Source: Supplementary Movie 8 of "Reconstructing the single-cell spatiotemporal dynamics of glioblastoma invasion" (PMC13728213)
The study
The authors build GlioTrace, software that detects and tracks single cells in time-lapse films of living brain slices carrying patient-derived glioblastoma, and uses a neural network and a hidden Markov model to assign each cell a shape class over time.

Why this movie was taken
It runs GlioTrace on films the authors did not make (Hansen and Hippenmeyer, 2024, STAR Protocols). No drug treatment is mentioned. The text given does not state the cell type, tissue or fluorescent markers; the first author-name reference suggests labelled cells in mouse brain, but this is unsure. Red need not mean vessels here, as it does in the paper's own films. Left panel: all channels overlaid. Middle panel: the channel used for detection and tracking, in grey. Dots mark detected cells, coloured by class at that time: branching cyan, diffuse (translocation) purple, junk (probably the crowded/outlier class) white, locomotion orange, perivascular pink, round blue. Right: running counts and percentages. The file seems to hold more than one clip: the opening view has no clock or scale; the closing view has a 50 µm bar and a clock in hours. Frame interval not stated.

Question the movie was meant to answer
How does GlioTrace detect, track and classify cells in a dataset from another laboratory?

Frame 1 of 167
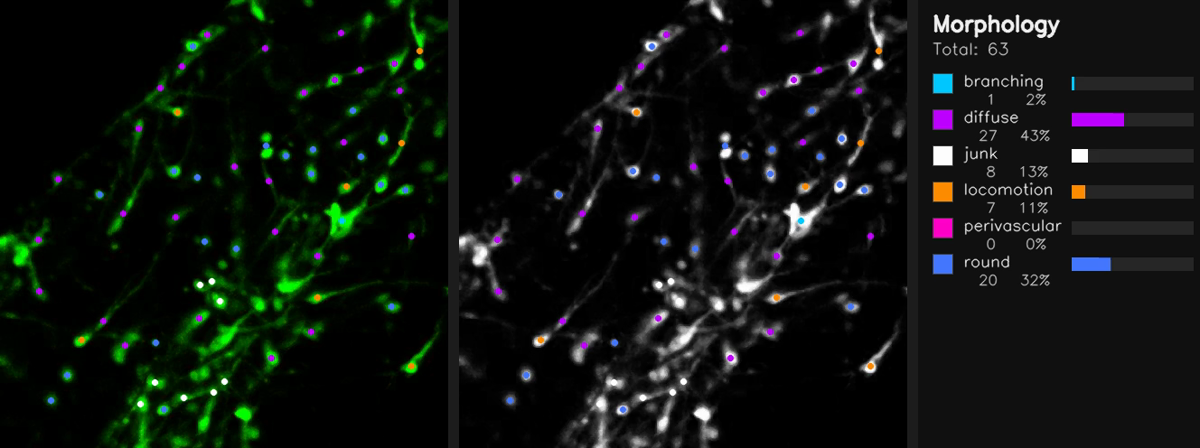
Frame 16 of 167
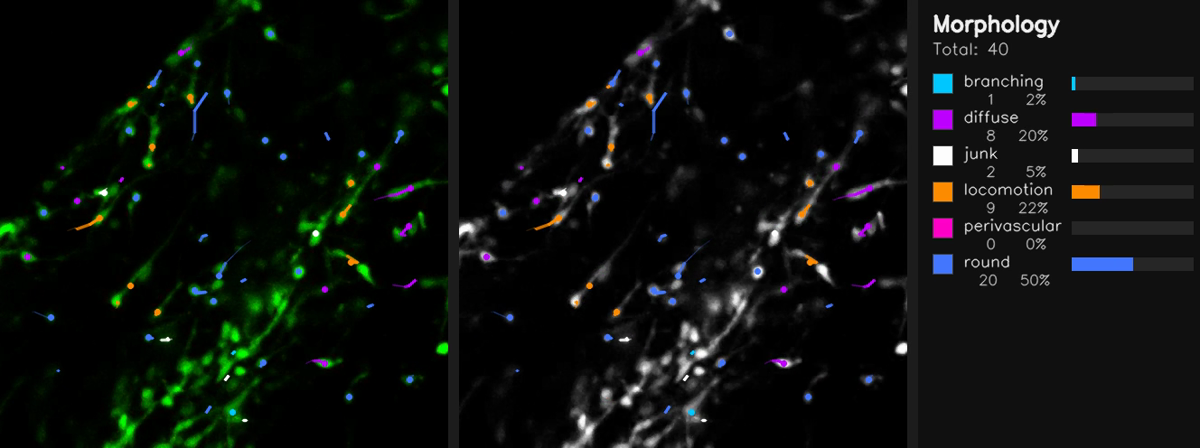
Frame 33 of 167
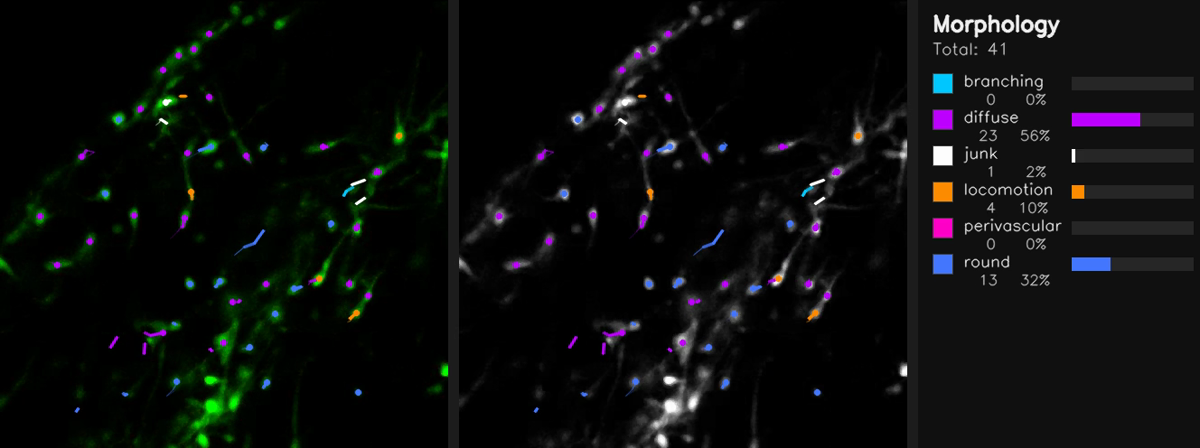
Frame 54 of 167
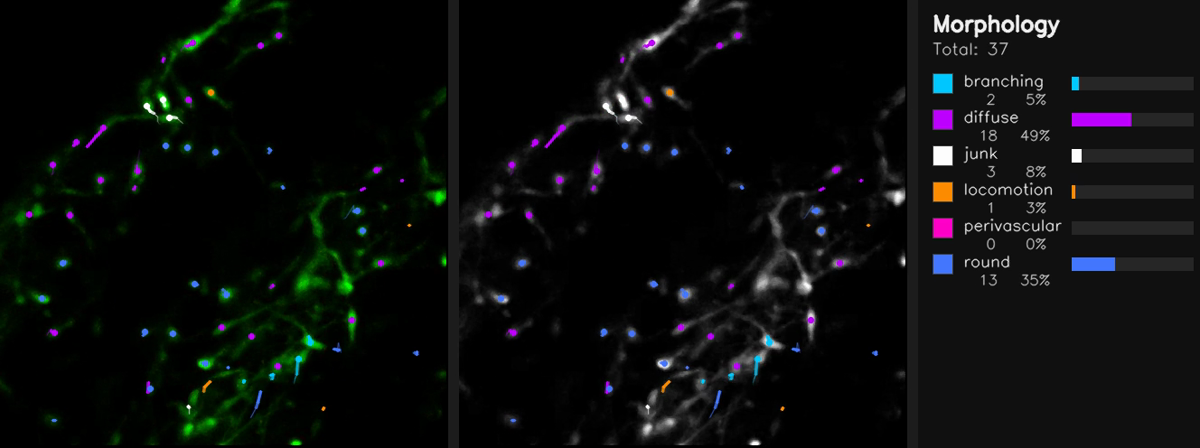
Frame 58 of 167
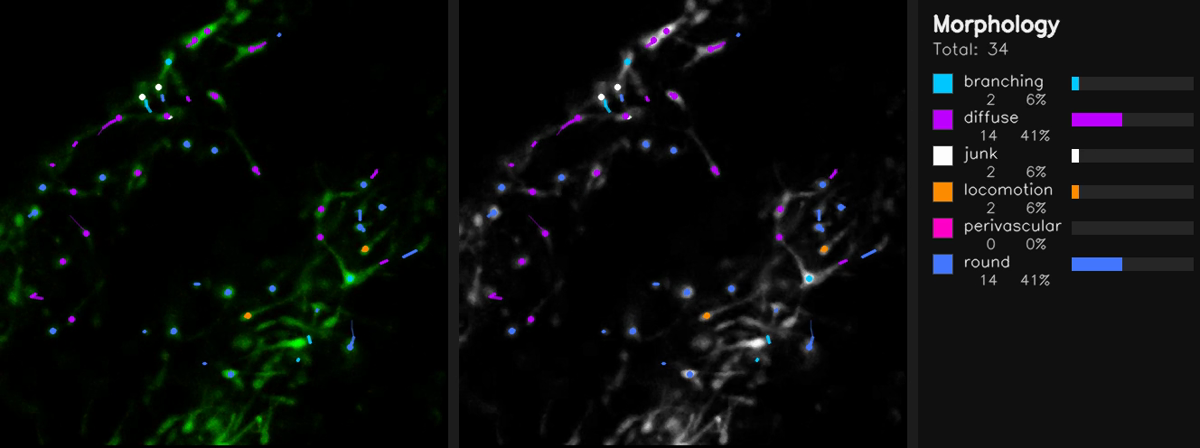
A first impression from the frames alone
Soma waits while its leading process forks, one arm withdraws, then the soma surges into the kept arm. Seen: the process forks ahead of a paused soma by frame 29, one arm is gone by frame 33, and the soma then makes its largest run along the other arm, later forking and pruning again. Known: branch selection steers migrating interneurons. Inference: this cell uses the same strategy. The kept arm was also the one near a passing cell's tail, so cell contact may stabilise the winning branch.

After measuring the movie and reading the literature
Migrating cell swaps its front branch, then jumps
In one migrating cell, probably a cortical interneuron, a side branch appeared on the long front process, the original front arm shrank away, and only then did the cell body jump along the new branch, turning by about 70 degrees.

This is one event in one cell. What it lacks comes first: no second scorable fork was found, ownership of the new strand cannot be tested in a single-colour flat image, and nothing here tests cause.

The cell is probably a cortical interneuron. The reviewer responses say the movie uses published projection-neuron and interneuron slices; the two-colour closing clip fits the projection-neuron protocol, leaving clip 1 as the interneuron set by elimination.

The cell crosses the gap between bundle and flank chain behind a very long leading process, which runs straight on, up and right, at frames 19-25. At frames 27-29 a second strand joins it at a bend. The body keeps moving as the Y forms (17.7 and 15.0 px per frame), then almost stops (3.6, 1.4, 0.0 px at frames 30-32). Meanwhile the original arm disappears from the tip inwards, its continuous signal reaching x=231, then 205, then nothing at frames 31, 32 and 33, in both panels. The new strand brightens from 0.055 at frame 29 to 0.182 at frame 32. The body then runs about 50 px along it in three frames, largest step 25.5 px, turning by about 72 degrees.

So the first reader's order holds in this event, with changes. The pause follows the fork. The arm given up is the original leading process. The body restarts in the same interval in which the last stub vanishes, so the lead of arm loss is one frame at most. The later fork is unsafe because its right prong is at least partly another cell.

Several measurements speak against a strong reading. Of five steps above 17 px, only one follows a verified arm loss, so pruning is not needed for a jump. One focus control failed because a cell moved into it; stable round cells and the tip-inward loss still make focus loss unlikely.

The best explanation is ordinary branch exchange followed by nuclear translocation. Published interneurons split growth cones and eliminate one branch, and extend new protrusions while retracting old ones; they also form side branches and jump after pauses. A dopaminergic neuron shows the other order.

Contact remains a lead. The strand is brightest under the passing cell at frames 26-28 and thinnest midway, and a third body comes down the same line. A growth cone would look the same. The likely source paper of the clip was not opened, so even this example may be known. Membrane and nuclear labels in depth, with many forks scored blind, would decide.

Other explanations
1. Contact-seeded branch (about 15%). A process of the passing cell or of a blurred third cell touches the bend and the target's branch grows along it. For: strand brightest at the neighbour's end at f26-28, thinnest midway; a third body at its far end from about f31. Against: a bright growth cone or an arm rising into focus gives the same profile; 1 event, crossings common.
2. The strand belongs to another cell and the soma only runs along it (about 15%). For: overlapping bodies at f35-44. Against: strand, leading process and soma become continuous. Not excluded without membrane labels.
3. Focus loss or bleaching mimics arm loss (about 5%). Against: tip-inward loss over three frames in both panels, stable round cells. One control process was unusable.
4. Ordinary saltation unrelated to pruning. Compatible with the above and not rejected: 4 of 5 large steps have no verified preceding arm loss.
5. Drift or splice: rejected.

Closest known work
Nearest: PMC11412908 (opened passages). Control MGE interneurons: the leading growth cone divides into paired branches, one growth cone collapses and its branch is eliminated. Same: fork then loss of one arm. It also cites interneurons that extend novel protrusions to the cortical plate while retracting tangential ones, which is very close to the exchange seen here.
PMC7642122 (opened): interstitial side branches (1.18 per h, about 29 min), pauses of about 31 min, and nucleokinesis in the 'selected direction of migration'.
PMC6349407 (opened passages): dopaminergic neuron; soma reaches the branch point before one process retracts, the other order.
PMC1950908 (opened passages): interneurons turn after radial glial contact (8%); no branch exchange.
PMC13542502 (opened passages): neuroblast contact speeds oligodendrocyte progenitors; plausibility only.
PMC10797208 (opened passages): projection-neuron protocol, two-colour films.
Lepiemme et al., 2021, the likely source of clip 1, was NOT opened, so it may show this behaviour.
Left as new: at most one frame-by-frame example and the untested idea that a neighbour's process seeds the kept arm.

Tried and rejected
Loop as replicate: rejected, exact repeat. Global drift: bystander centroids within about 6 px. Focus loss: not supported, though one control process was unusable. The f34-46 fork as second example: rejected, overlapping cell. Soma kymograph peak failed at f28-29 because the passing cell was brighter; replaced by a local blob search around hand-read positions, within 13 px. Other forks in clip 1: too crowded to score. Ten searches found no paper on contact-seeded branch exchange; that is not proof of absence. My earlier statement that clip 1's cell type is unknown is replaced by 'probably cortical interneurons'.

